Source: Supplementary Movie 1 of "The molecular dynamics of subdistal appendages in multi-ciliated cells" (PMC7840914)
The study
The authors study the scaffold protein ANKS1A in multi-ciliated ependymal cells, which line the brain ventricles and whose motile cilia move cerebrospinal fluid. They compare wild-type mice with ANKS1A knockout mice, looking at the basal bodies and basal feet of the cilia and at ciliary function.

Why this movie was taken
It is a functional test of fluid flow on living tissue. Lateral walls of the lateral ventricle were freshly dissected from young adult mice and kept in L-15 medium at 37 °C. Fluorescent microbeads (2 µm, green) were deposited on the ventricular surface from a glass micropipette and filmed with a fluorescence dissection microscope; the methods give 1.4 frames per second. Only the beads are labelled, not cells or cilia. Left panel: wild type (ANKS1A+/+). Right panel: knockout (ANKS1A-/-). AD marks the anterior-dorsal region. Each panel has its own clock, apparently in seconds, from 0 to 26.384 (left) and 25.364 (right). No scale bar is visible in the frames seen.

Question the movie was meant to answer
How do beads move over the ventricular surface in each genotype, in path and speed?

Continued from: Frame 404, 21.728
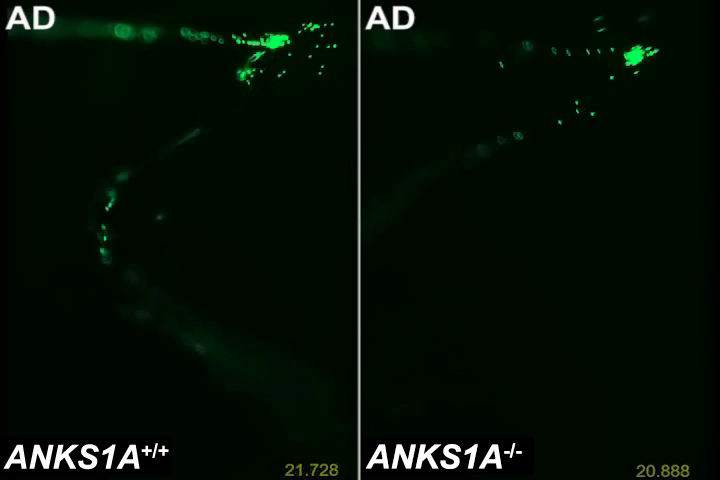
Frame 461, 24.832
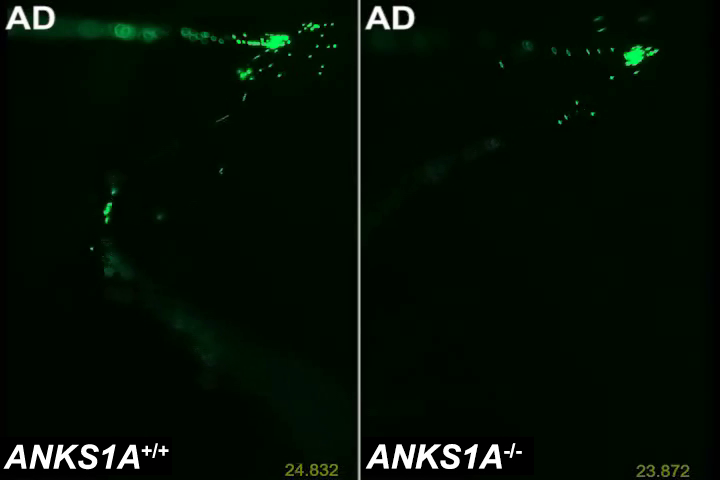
The wild-type ependyma moves a whole batch from release to bend here. The collecting spot is crowded at 22.504. By 23.280 beads form a chain of streaks through the turn, at 24.056 a blurred group enters the bend, and by 24.832 sharp beads are packed there. The three-lobed clump at the spot stays behind unchanged, so part of that crowding is adhesion. At 24.056 a single bead appears beside the turn, outside the lane on the side away from AD, just as a bead that had lingered next to a fixed neighbour on that side of the spot disappears; it is probably the same bead. It then travels ventrally and toward the AD side at a comparable pace. The cilia thus probably drive a broader sheet of flow, and the narrow lane partly reflects where beads are released. That makes adhesion likelier for the motionless bead inside the curve, although the moving bead has not reached its position.

The knockout ependyma keeps its near-wall heading but carries a ringed bead only a short way in 3 s. If the wild-type batch is one group, it moves about tenfold faster, at a roughly similar distance from the source and assuming equal magnification. A sharper knockout bead creeps more slowly still past stationary neighbours, so weak thrust near the wall remains likely, with direction largely preserved.

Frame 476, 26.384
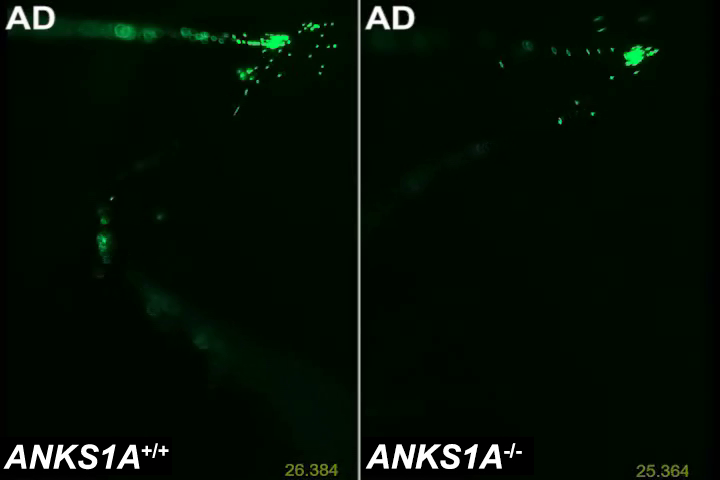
The wild-type ependyma slows the batch at the bend and turns it ventrally as a group. It moves slowly in each of the two exposures, somewhat farther in the second, then blurs by 26.384, probably as flow lifts beads off the wall. The bead outside the lane first covers about three times the batch's step, nearing the motionless bead inside the curve before dropping from view. Fluid close to that fixed bead therefore moves, making adhesion still likelier. Fresh streaks below the collecting spot show that the early drive persists past the beads now stuck there.

The knockout ependyma still guides its ringed bead along the same heading, at about one-fifth of that outside bead's step and about half of the batch's, so the gap is small where wild-type flow is slowest. The ringed bead's steps lengthen as it blurs, which supports faster fluid higher above the wall. Near the source, a creeping bead reaches one that has never moved, and the movie ends before showing whether it sticks. To the end, the knockout mainly shows slow, directed transport, consistent with weak or poorly synchronised thrust. Beads alone cannot reveal beat frequency or basal-foot alignment, and this is one wall per genotype.

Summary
Ependymal cells move fluid when their many motile cilia beat in a shared direction. From other work, basal feet mark that direction and neighbouring cells align. Here, beads report the resulting current near the ventricular wall.

The wild-type ependyma drew beads from the dorsal edge within 0.8 s and carried the first to the far bend by 3.9 s. To 26.4 s, successive batches followed the same curve toward AD, then ventrally and back away from AD. This resembles the known route around the anterior horn toward the foramen of Monro (PMC11870595), so the tissue probably sets it. Flow was fastest just beyond the turn, where beads covered about a third of the field's width in 0.78 s, and slower at a collecting spot and the distal bend.

The knockout ependyma received its main bead load at about 3.7–4.5 s. It moved the cloud ventrally and toward AD, separating a blurred front that reached the field edge by about 13 s from slow, sharply focused beads behind. Fixed scattered beads in both genotypes probably adhered to tissue or mucus. The knockout thus kept directed transport, probably with weaker or less synchronised thrust near the wall.

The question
The movie answers partly. Speed is clearest: wild-type beads crossed the midsection at roughly 0.35–0.5 field widths per second, the knockout's blurred front moved at about 0.1, and its near-wall beads at about 0.01–0.03 (knockout clock 11.190–25.364). The gap is thus about four- to fivefold for the front and tenfold or more near the wall, assuming equal magnification; the movie's own description reports sevenfold. It is not universal: the knockout front outpaced the farthest wild-type beads around 11.6, and at the bend the wild-type batch moved only about twice as fast as a near-wall knockout bead (26.384).

For path, both genotypes move beads ventrally and toward AD. Wild type then turns ventrally and back. The knockout carries beads farther toward AD before its cloud begins to curve ventrally at the field edge (from about 14 s), so the turn is displaced or later rather than shown to be absent. Out-of-focus beads over the ventral knockout wall drifted slowly toward AD, opposite to the wild-type distal current, but they may be well above the cilia. The control wall in the paper's Supplementary Movie 3 shows a similar curve, which makes the wild-type bend unlikely to be chance. Release site, bead load, height and adhesion differ, only one wall per genotype is shown here, and cilia are unseen.

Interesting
First, knockout beads higher above the wall moved faster than sharp near-wall beads (11.190, 15.666), and a single bead sped up by about half as it blurred (20.888–25.364). Thrust at the wall may be weak while fluid above is carried by wider circulation, or beads may drag on cilia or mucus. I am moderately sure of the gradient, less of its cause. In another mutant, Kif6, slower wall flow comes with both reduced ciliary motility and disturbed ciliary orientation (PMC10924229), so either could act here. Tracking beads in three dimensions, with cilia imaged and then stopped, would test this.

Second, wild-type beads repeatedly crowded at one spot ventral to the source, then sped up (11.640, 16.296, 26.384). One bead was fixed there from time zero and about three were by 22.5 s, so beads both slow down and stick there. A patch of sparse or misaligned tufts, or mucus, is a guess. Releasing beads elsewhere, then staining cilia and basal feet there, would test it.

Third, wild-type beads slowed, bunched and then blurred at the bend (16.296, 26.384). Currents from differently oriented tufts may meet there and lift fluid off the wall, or the wall may curve away at the anterior horn. I am fairly sure of the slowing, unsure of the lifting. Mapping wall shape, tuft orientation and bead height together would separate these.

